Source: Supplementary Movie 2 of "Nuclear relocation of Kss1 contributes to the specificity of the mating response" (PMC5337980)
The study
The author films living budding yeast (Saccharomyces cerevisiae, W303 background) to follow where Kss1 is located when cells are exposed to mating pheromone, and tests mutants of the mating pathway.

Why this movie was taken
It shows a ste5∆ mutant, which lacks Ste5, the signalling scaffold of the mating pathway. It belongs to a set comparing pathway deletions with wild type. Alpha-factor (1 µM final) is added at time 0. The three panels appear to be, left to right: brightfield; histone Hta2-CFP (cyan), marking nuclei; and Kss1 tagged with the YFP variant mCitrine (yellow), showing where Kss1 is. YFP display range is fixed at 100-400. Widefield epifluorescence, 40X oil objective, 30 °C. The printed clock runs from -3 to +14 min over 18 frames, so about 1 min per frame. No scale bar is visible in the frames supplied.

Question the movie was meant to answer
How is Kss1 distributed between nucleus and cytoplasm in cells without Ste5, and does this change or stay the same after pheromone is added?

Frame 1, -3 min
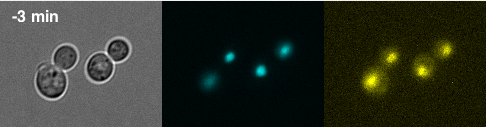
These budding yeast carry a mating pathway whose central scaffold is missing. Normally, alpha-factor binds the receptor Ste2 on a MATa cell and frees Gβγ. Gβγ draws Ste5 to the plasma membrane, where Ste5 brings together the kinases Ste11, Ste7 and Fus3. Ste7 also activates Kss1, a second MAP kinase. From other work, inactive Kss1 binds the transcription factor Ste12 and its Dig repressors in the nucleus, helping keep mating and filamentation genes off, while Ste7 can hold Kss1 in the cytoplasm. Without Ste5, pheromone should be sensed but hardly relayed to the MAP kinases, so the test is whether Kss1 stays where it is.

Three minutes before pheromone, Kss1 is concentrated in the nuclei: in all four cell bodies the mCitrine peak falls on or close to the Hta2-marked nucleus, over a weaker cytoplasmic haze. Resting nuclear enrichment therefore does not require Ste5, probably because nuclear partners retain Kss1. The cells sit as two larger–smaller pairs with a nucleus in each body, so nuclear division is complete, though brightfield cannot show whether they have separated. The largest cell's Hta2 signal is dim and diffuse, probably from defocus, making its nuclear boundary less reliable.

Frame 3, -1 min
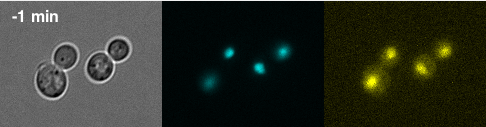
Before pheromone, Kss1 keeps the same distribution for two minutes: in all four cell bodies it stays concentrated over the Hta2-marked nucleus above a weaker cytoplasmic haze. This gives the ste5∆ cells a steady baseline for judging any change after alpha-factor.

The nuclei themselves are moving, and Kss1 moves with them. In the smaller cell of one pair, the nucleus shifts slightly away from its partner while the cell stays in place, and the Kss1 peak makes the same move. In the larger cell of the other pair, the nucleus goes from round to tapered to lobed, and Kss1 stretches along the same axis. This strengthens the view that the peak is nuclear Kss1 rather than a nearby cytoplasmic pool. Cytoplasmic microtubules probably tug on the nucleus, though a vacuole pressing on it or rotation through the focal plane could also alter its outline. Individual Kss1 molecules may still shuttle between compartments, since a steady ratio only shows that import, export and retention balance.

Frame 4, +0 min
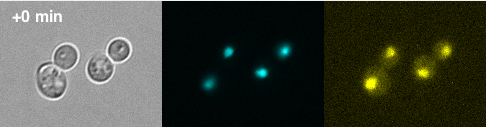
Alpha-factor is added at this time point, and Kss1 remains concentrated over the Hta2-marked nucleus in all four cell bodies. This is too early to test the pathway. Even in wild-type cells, pheromone must first bind Ste2 and the kinases must be activated, so this frame is best read as the last of the baseline.

The nucleus of the larger cell in one pair has moved several times farther than the cell itself, and Kss1 has moved with it, leaving its weaker cytoplasmic haze on the side the nucleus vacated. Such movement within a minute probably reflects microtubule pulling or the vacuole pushing. It began before pheromone, so it is not evidence of a response.

In the largest cell, Hta2 is now more compact and coincides with the Kss1 peak, making its nuclear assignment firmer. Brightfield focus changed too, supporting the earlier suspicion of defocus rather than a change in chromatin.

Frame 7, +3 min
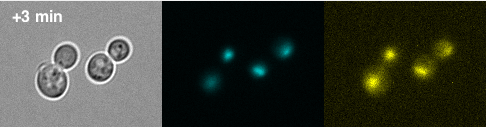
Three minutes into alpha-factor, the ste5∆ cells still hold Kss1 in the nucleus: its peak stays over the Hta2-marked nucleus in all four cell bodies. This is already late enough to matter. In the same study's wild-type movie, nuclear Kss1 starts falling within one to two minutes and by +3 min is down by roughly a quarter to two fifths while Hta2 remains in place. A sensor of Fus3 and Kss1 activity likewise leaves the nucleus 3 to 4 minutes after stimulation in G1 cells (PMC4521377). Here Ste2 and its G protein should still sense pheromone, but freed Gβγ has no Ste5 to recruit, so the signal probably stops there and Kss1 keeps its nuclear partners.

Kss1 looks less sharply concentrated in the largest cell, and Hta2 dims and spreads there too, so drifting focus explains it. In the smaller cell of the other pair Hta2 also dims, but between +2 and +3 min Kss1 flattens somewhat more than Hta2 does. Defocus probably accounts for much of this, though a small, partial loss from that nucleus cannot be excluded.

In the larger cell of that second pair, the nucleus shifts, tapers and then elongates, and Kss1 follows, continuing its pre-pheromone movement.

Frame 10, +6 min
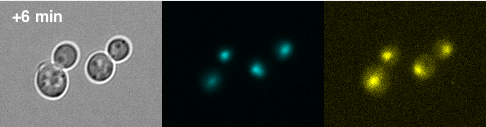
Six minutes after alpha-factor, Kss1 still sits in the nucleus of these ste5∆ cells, with its peak on or close to Hta2 in all four cell bodies and no lasting rise in the cytoplasmic haze. In the same study's wild-type movie, nuclear Kss1 is clearly reduced by now, so the missing response is informative. Without Ste5 to relay the Gβγ signal, Kss1 probably remains unactivated and held by Ste12 and its Dig repressors, though localization does not measure its activity.

In the smaller cell of the second pair, Kss1 gathers in the nucleus again after its dip at +3 min: its peak rises by about a quarter, whereas Hta2 brightens by only about a tenth and stays about as spread. Focus alone therefore does not neatly explain the dip. A brief, partial exit is possible, but it would be one cell and one time point, unlike the sustained loss in wild type.

In the first pair's smaller cell, the nucleus shifts within a minute and then stays near its new position. Kss1 moves with it, exposing cytoplasmic haze on the vacated side. That haze could be mistaken for export, but the nuclear peak persists.

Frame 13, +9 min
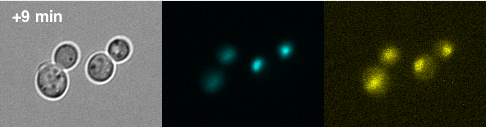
Nine minutes after alpha-factor, the ste5∆ cells still keep Kss1 mainly in the nucleus. Its peak stays on or close to Hta2 in all four cell bodies, and no cell shows a lasting shift to the cytoplasm. This fits a signal that stops before the MAP kinases, leaving Kss1 with its nuclear partners, although alternative explanations such as a failure to sense pheromone would look the same here.

The apparent loss in the first pair's smaller cell is the change most easily mistaken for export. Between +8 and +9 min its nucleus moves back toward the cell centre, and Kss1 dims and spreads, but Hta2 dims by at least as large a fraction, about a third. Meanwhile, Hta2 and Kss1 sharpen in the other pair's smaller cell. Nuclei moving individually in depth could do this, and so could one shared focus shift acting on nuclei at different heights; neither requires Kss1 to cross the nuclear envelope.

In the second pair's larger cell, the nucleus elongates most by +8 min and is still elongated at +9 min. Its long axis swings round as it does so, and Kss1 follows.

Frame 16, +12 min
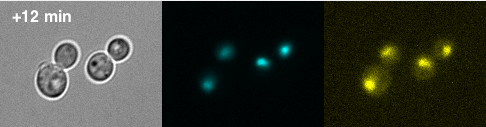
At twelve minutes after alpha-factor, Kss1 is still held in the nuclei of these ste5∆ cells, which fits a pathway that stays largely silent without its scaffold. The peak follows Hta2 in all four cell bodies, and none shows sustained cytoplasmic gain.

The largest cell now looks as if it had imported Kss1, but its nucleus has shifted away from its partner, and Hta2 and Kss1 both become compact between +11 and +12 min. Its smaller partner sharpens by +11 min and blurs again by +12, also in both markers. Since a histone does not shuttle with Kss1, nuclear position relative to focus explains this better than transport.

In the second pair's larger cell, the nucleus swings its long axis through roughly 75 degrees since +9 min and travels about a fifth of the cell's diameter, toward the side facing its partner, with Kss1 inside. Microtubule pulling or vacuole pressure could drive this.

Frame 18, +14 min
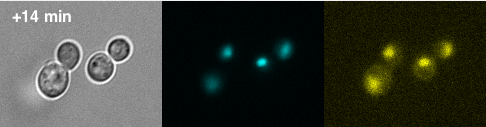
By fourteen minutes after alpha-factor, the ste5∆ cells have kept Kss1 mainly nuclear throughout the recording: its peak still follows Hta2 in all four cell bodies. Nuclear retention therefore needs no Ste5, and pheromone causes no clear redistribution without it. In the same study's wild-type movie, Kss1 leaves the nucleus in part within three minutes and most nuclei stay depleted, while ste11∆ cells, which lack the first kinase of the cascade, retain it as these do. The simplest reading is that without Ste5 the signal stops before Kss1, which stays with its nuclear partners, although this movie carries no separate proof that these cells sensed alpha-factor.

The largest cell's apparent import at +12 min has reversed. Kss1 spreads by +13 min and stays diffuse, but Hta2 dims and broadens with it, while both markers sharpen in its smaller partner. In the other pair's smaller cell, both broaden by +14 min. Nuclei at different heights relative to focus explain this better than export, though a small cytoplasmic gain in the largest cell cannot be excluded.

The second pair's larger cell keeps a compact nucleus that tilts and then rounds up with Kss1 inside, making it the clearest evidence for retention.

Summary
In wild-type MATa yeast, alpha-factor activates Ste2, freed Gβγ recruits Ste5, and Ste5 assembles the kinases that activate Fus3 and Kss1. These ste5∆ cells lack that scaffold, so the signal probably stops before Kss1. From other work, inactive Kss1 helps repress Ste12 through Dig1 (PMC10584130). In the same study's ste12∆ and dig1∆ste12∆ movies, Kss1 is spread more evenly even before pheromone, supporting these partners as its nuclear anchor.

From -3 to 0 min, all four cell bodies concentrated Kss1 over the Hta2-marked nucleus, above a weaker cytoplasmic haze. After alpha-factor, that pattern persisted to +14 min. Kss1 followed the nuclei as they moved and changed outline, most clearly in the second pair's larger cell. Most temporary blurring, as in the first pair's smaller cell at +9 min, affected Hta2 as well, so nuclear position relative to focus explains it better than export. One dip, in the second pair's smaller cell at +3 min, was somewhat deeper for Kss1 than for Hta2 but did not last. The cells showed no obvious mating projection, though 14 minutes is early for one.

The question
Without Ste5, Kss1 is mainly nuclear, with a smaller cytoplasmic pool, and shows no sustained redistribution during 14 minutes of pheromone. The movie answers this clearly for large changes in these four cells: -3 to 0 min gives the baseline, and +6, +9 and +14 min show the retained nuclear peaks. The wild-type movie gives the contrast: nuclear Kss1 falls by roughly a quarter to two fifths by +3 min in all five nuclei measured, with Hta2 still in place. ste11∆ cells retain Kss1 as these do. Together they indicate that the pheromone-induced shift needs Ste5 and the cascade it assembles. The answer is only partial for small changes, because widefield blur mixes the compartments, especially in the largest cell, where the brightest nuclear signal also reaches the top of the display range. A steady distribution does not exclude continued shuttling or altered activity, and evidence that these cells sensed alpha-factor is still needed.

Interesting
First, the second pair's larger cell repeatedly moves, tilts and elongates its nucleus, beginning before pheromone. Microtubule pulling or vacuole pressure could cause this. I am confident of the movement but not its cause. Labelled tubulin and vacuole membrane, imaged in z-stacks with and without nocodazole, would separate them.

Second, the second pair's smaller cell shows a Kss1 dip at +3 min that recovers by +6 min more than Hta2 does, at about the time wild-type cells lose nuclear Kss1. It could be a weak, brief response or simply focus and noise. Confidence is low because it rests on one cell. Z-stacks of many ste5∆ cells, with a MAP kinase activity sensor and a mock addition, would test it.

Third, no new bud is evident over 17 minutes, although each body has a nucleus, and the first pair's smaller cell enlarges its outline by about a tenth, growing more oval. The cells may be in G1 or still completing separation. Confidence is low because the recording is short and focus affects the outline. Bud-neck and Whi5 markers, followed longer with and without pheromone, would tell.

